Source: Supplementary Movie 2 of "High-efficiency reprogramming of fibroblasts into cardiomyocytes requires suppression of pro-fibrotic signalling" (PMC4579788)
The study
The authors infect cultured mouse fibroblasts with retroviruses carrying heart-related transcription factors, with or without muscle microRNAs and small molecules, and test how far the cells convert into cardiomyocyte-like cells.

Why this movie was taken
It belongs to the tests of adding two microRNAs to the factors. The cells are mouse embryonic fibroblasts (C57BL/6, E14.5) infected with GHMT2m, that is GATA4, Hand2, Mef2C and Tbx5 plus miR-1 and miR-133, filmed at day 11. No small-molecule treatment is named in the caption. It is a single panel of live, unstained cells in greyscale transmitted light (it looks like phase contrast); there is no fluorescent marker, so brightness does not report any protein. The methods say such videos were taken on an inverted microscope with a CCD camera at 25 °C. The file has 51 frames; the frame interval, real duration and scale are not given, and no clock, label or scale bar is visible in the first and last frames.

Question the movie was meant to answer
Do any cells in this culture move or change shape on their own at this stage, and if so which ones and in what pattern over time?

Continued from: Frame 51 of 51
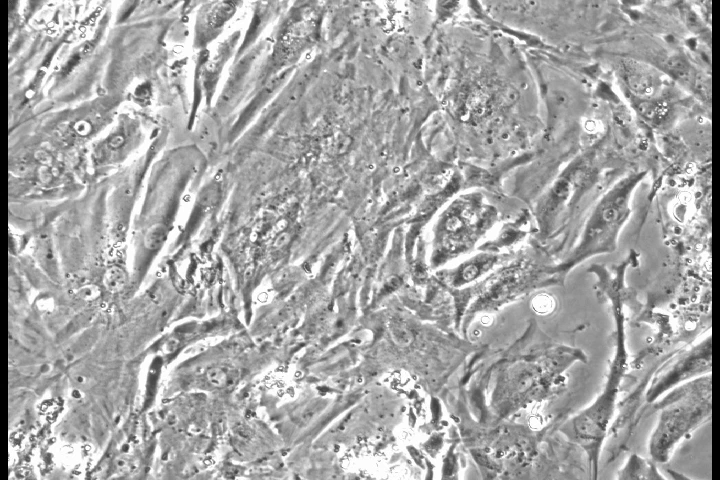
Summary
Four cardiac transcription factors plus miR-1 and miR-133 push these embryonic fibroblasts toward a heart-muscle programme. Full conversion would require sarcomeres, an excitable membrane and calcium cycling. By day 11 the layer is crowded with flat, spindle-shaped and branched cells, plus refractile clumps that are probably dead cells. From frame 1 to frame 51 it shows no net crawling or spreading.

Inside that stationary layer, several cells move briefly and recover. The clearest is a large granular cell beside the elongated one. Its granules converge and spread again in four contractions, peaking near frames 5, 17 to 20, 32 and 46. Different parts of it shorten at different moments, so the contraction probably travels as a wave. A flat cell bordering the open gap shifts its granules near frames 9 to 13, 19, 29 and 43. The tapered neighbour and a cell at the field's edge each make one travelling shift. The elongated cell stays passive: its changes in shading follow fringes that move across distant parts of the field at the same time. Real time is unknown.

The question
Yes. Some cells move on their own, weakly and mostly inside fixed outlines. The large granular cell is the best case: compare frame 11 with frames 18 to 20, or frame 42 with 46. Its contents shift by at most about one twentieth of the elongated cell's nuclear diameter and then return. Peaks come roughly 12 to 15 frame steps apart, so it is fairly rhythmic, but no beats per minute can be given. The flat cell by the gap recurs less evenly, at about 8 to 14 steps. A thick neighbour with a ring-shaped nucleolus shifts very weakly. These cells are not in step, and many others, including the elongated and compact haloed cells, do not visibly move. Brief, recurring, reversible shifts also occur in the paper's movies labelled as spontaneously beating, so weak beating is the likely reading here; in other work, a GHMT vector gave beating cells from embryonic fibroblasts from about day 11, with TGF-β inhibitors [PMC6800441]. Working sarcomeres and calcium release are inferred, not seen.

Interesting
1. In the large granular cell, the tapered end, middle and far end contract at different times, with the tapered end leading at frames 16 to 20 and trailing at frames 46 to 48. Calcium waves starting at different sites could do this, as they cause asynchronous contraction in other heart cells [PMC9842683]. Two overlapping cells could mimic it, because its borders are hard to resolve. Confidence is moderate. Fast calcium imaging with a membrane label, then α-actinin staining of the same cell, would test it.

2. Active cells keep separate time although they share one crowded layer. Electrical coupling may be missing, or the unconverted cells between them may not conduct. I am fairly confident of the different timing, but unsure why. Calcium imaging across the layer, dye transfer and connexin 43 staining would separate these explanations.

3. A compact, strongly haloed cell away from the elongated one contains several rounded bodies and stays still. It could be multinucleate, through fusion or failed division, or have one nucleus with large nucleoli, or vacuoles. Confidence is low. DNA and membrane staining would settle its contents; mixing differently labelled cells would test fusion.

